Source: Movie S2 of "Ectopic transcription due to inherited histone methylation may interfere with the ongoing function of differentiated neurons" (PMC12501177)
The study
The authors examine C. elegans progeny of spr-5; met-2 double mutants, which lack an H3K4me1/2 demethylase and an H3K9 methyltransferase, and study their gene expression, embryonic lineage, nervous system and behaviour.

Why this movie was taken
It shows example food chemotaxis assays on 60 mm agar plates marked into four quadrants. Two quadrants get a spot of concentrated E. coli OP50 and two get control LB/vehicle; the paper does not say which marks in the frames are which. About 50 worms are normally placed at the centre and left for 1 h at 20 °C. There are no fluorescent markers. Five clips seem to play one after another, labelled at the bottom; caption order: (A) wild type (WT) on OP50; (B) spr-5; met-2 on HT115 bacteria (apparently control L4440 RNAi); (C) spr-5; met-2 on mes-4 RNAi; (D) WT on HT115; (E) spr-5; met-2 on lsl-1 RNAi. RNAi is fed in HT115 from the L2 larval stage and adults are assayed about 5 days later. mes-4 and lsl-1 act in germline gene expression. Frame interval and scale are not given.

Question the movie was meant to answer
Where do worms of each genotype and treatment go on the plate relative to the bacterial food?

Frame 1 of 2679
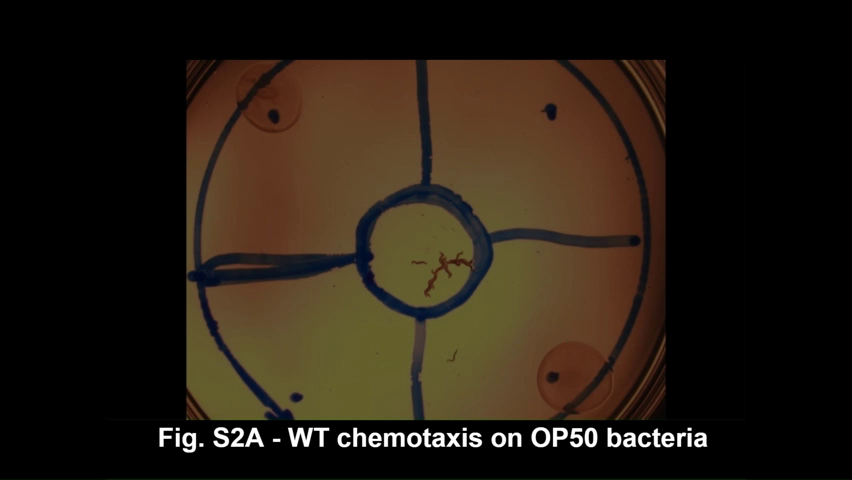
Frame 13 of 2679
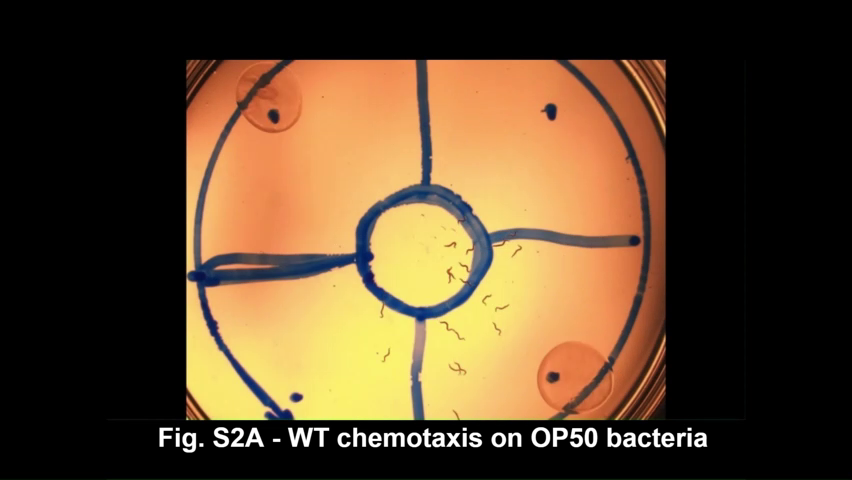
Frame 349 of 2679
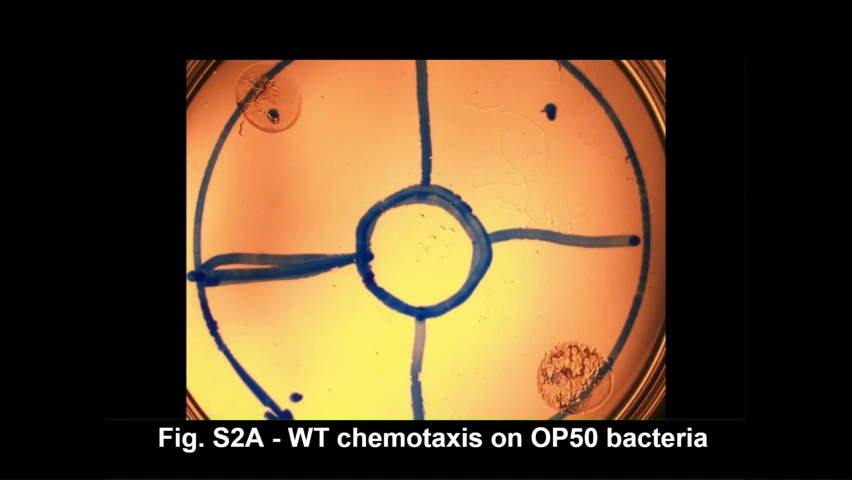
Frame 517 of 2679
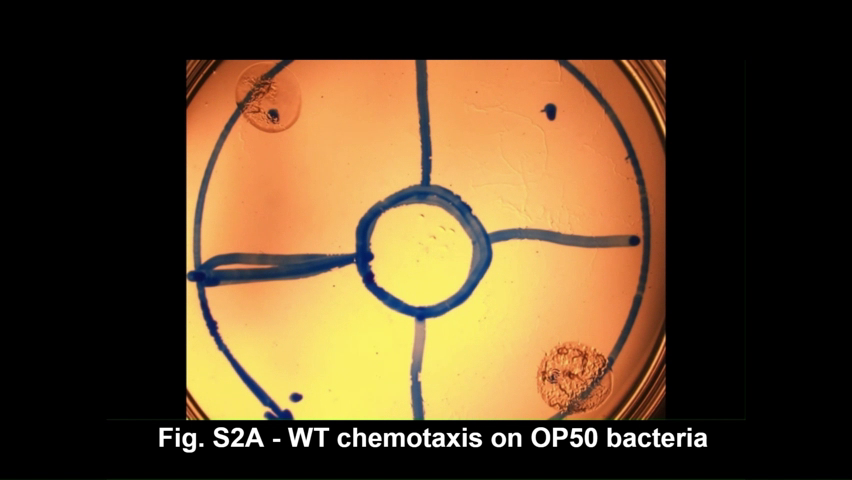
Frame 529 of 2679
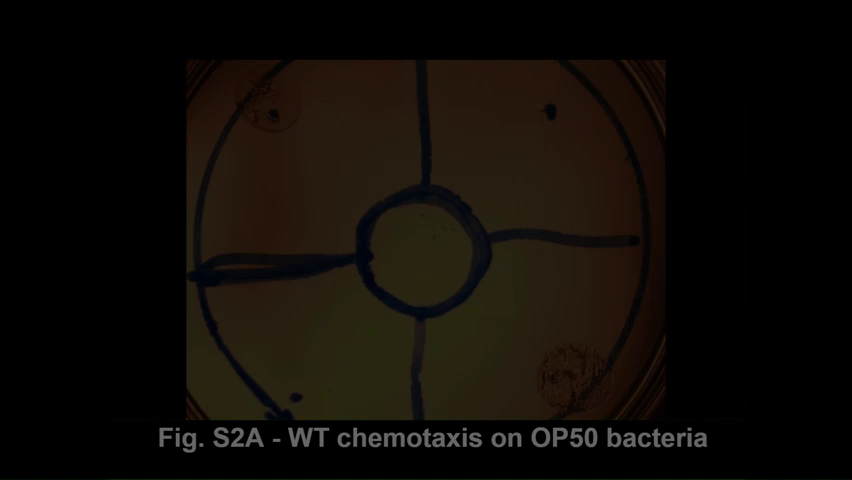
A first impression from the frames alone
Food spots differ in visible thickness between plates, and the faint ones coincide with slower gathering. Seen: the spots are faint at the start of the uncorrected spr-5; met-2 clip (553) and the HT115 wild-type clip (1627), clearer on the OP50 wild-type and mes-4 RNAi plates (1, 1087), and strongest on the lsl-1 RNAi plate (2155). The two faint-spot plates are also those where worms gather late or poorly. Known: a denser or older lawn generally gives a stronger odour and chemical gradient. Inference: part of the apparent knockdown rescue could come from a stronger food cue. The HT115 wild-type plate also has faint spots yet fills better than the mutant plate, so this would not explain the whole mutant defect.

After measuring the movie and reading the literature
Food drops were unequal between example worm plates
The bacterial food drops on the five example plates differ in visible darkness, but with one plate per condition the movie cannot show whether thicker food, the gene treatment or when each clip starts made some worms gather sooner.

The tests that would settle cause come first: plates with matched food density, and several plates per condition. Neither can be run on this movie, which has one plate for each of five conditions, and the table of individual assays was not available.

What is seen is that the food drops are not alike. On 3 of 5 plates (lsl-1 RNAi, wild type on OP50, mes-4 RNAi) both drops are darker than on the other 2 (control-RNAi mutant, wild type on HT115). Background-corrected log contrast averages about 0.37, 0.23 and 0.11 against 0.04 and 0.04, with the same split uncorrected. The faint pair lies at the limit set by uneven lighting, and the lower-right drop is darker on all five plates, so exact ratios are not trustworthy. That darker means more bacteria is inferred, not calibrated.

The link to behaviour is mixed. Worms first enter darker drops sooner (rank correlation -0.9 and -0.67 at the two positions), and within each genotype fewer worms keep moving outside food where drops are darker. But the darker-drop clips also begin later in the assay: the fraction of worms already outside the start circle runs in the same order as darkness, and the HT115 wild-type clip begins with worms still in liquid. Entry time therefore cannot separate food from clip timing. Final gathering shows no pooled relation (rank correlation 0). The HT115 wild type comes second with the faintest drops, the lsl-1 plate empties its centre slowly despite the darkest, the outside-area measure reverses in wild type, and within plates the darker drop wins on only 2 of 5.

The general principle is known. With deliberately set densities, worm numbers on a drop rise with bacterial density (PMC10425387), and time on patch does too (PMC12422737). What remains new is only that drops differ among these published examples.

The paper's conclusion rests on more than the clips: 14 control, 12 mes-4 and 14 lsl-1 assays (Fig. 3C), rescue by neuronal lsl-1 knockdown (Fig. 3D), and mutant defects toward two pure odorants, 8 assays each (Fig. S5), though the last bears on the defect rather than the rescue. Its methods give volume and nominal concentration but no density check, drying time or blinding.

I conclude that uneven food drops are probably real and unreported, and a fair caution about using these clips as visual proof. Whether they affected the worms here is untested; that they explain a material part of the published rescue is unlikely, about 10%.

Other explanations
1. A thicker food cue produces part of the apparent rescue (30% for these clips, about 10% as a material part of the published averages). For: earlier first entry with darker spots (rho -0.9, -0.67); within-genotype outside motion; density-dependent patch occupancy is established. Against: pooled final share rho 0; E slow to clear the centre and not above C in final share; the darker spot wins on only 2 of 5 plates.
2. Clips start at different stages, which by itself gives earlier entry on E and A (about 50% as the main reason for the entry-time link). For: worm area already outside the start circle has the same order as contrast; D starts in liquid. Against: would not explain final occupancy.
3. Optical artefact (lighting, focus, wet drop) without more bacteria (15% as sole cause). For: blank-disc range covers B and D; LR darker than UL on 5 of 5. Against: same 3-against-2 split at both positions, flat interior darkening as well as rim.
4. Worms had already altered spots before the clip (5% as sole cause). For: marks in A UL and E at the start. Against: A LR and C UL are smooth yet darker than B and D.
5. HT115 rearing lowers wild-type gathering (authors' reading, index 0.9 to 0.55). In the movie, A against D also differs in spot contrast and clip stage, so this one pair cannot decide.

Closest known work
Nearest: PMC10425387 (Commun Biol 2023; opened). Worms placed at the centre of five drops of OD-controlled bacteria; numbers on a patch rise sigmoidally with density for OP50 and other strains (12 in all). Same: density governs gathering at drops. Differs: density set deliberately, choice within one plate, no spr-5;met-2 or RNAi rescue.
PMC12422737 (eLife 2025; opened): time on OP50 patches rises monotonically with relative density, estimated by imaging; differs in small patches and tracked individuals.
PMC11953739 (MicroPubl Biol 2025; abstract only): chemotaxis assay controlling for unknown gradients and dispersal.
PMC12501177 (source; opened): same plates, no lawn measurement found.
PMC13684460 (LSL-1 preprint; short record opened): no mention of chemotaxis.
Left as new: only that food drops differ among these five published example plates, a caution about method.

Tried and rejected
Worm-area counts inside spots: rejected, because ink and churned lawn count as worms. Automatic rim fit: misplaced A UL, D UL and E LR circles; replaced by fixed circles with a jitter test. Uncorrected contrast: inflated by the lighting slope (blank discs up to about 0.09); plane correction added. First-entry times in a check included illumination-jump frames (gave E LR 5); recomputed without them (E LR 40) at four thresholds. Arrival in minutes: no frame interval and unequal starting stages. A first zoomed montage failed on a library argument and was redone. My earlier within-plate statement omitted plate B; corrected to 2 of 5 for, 3 of 5 against.

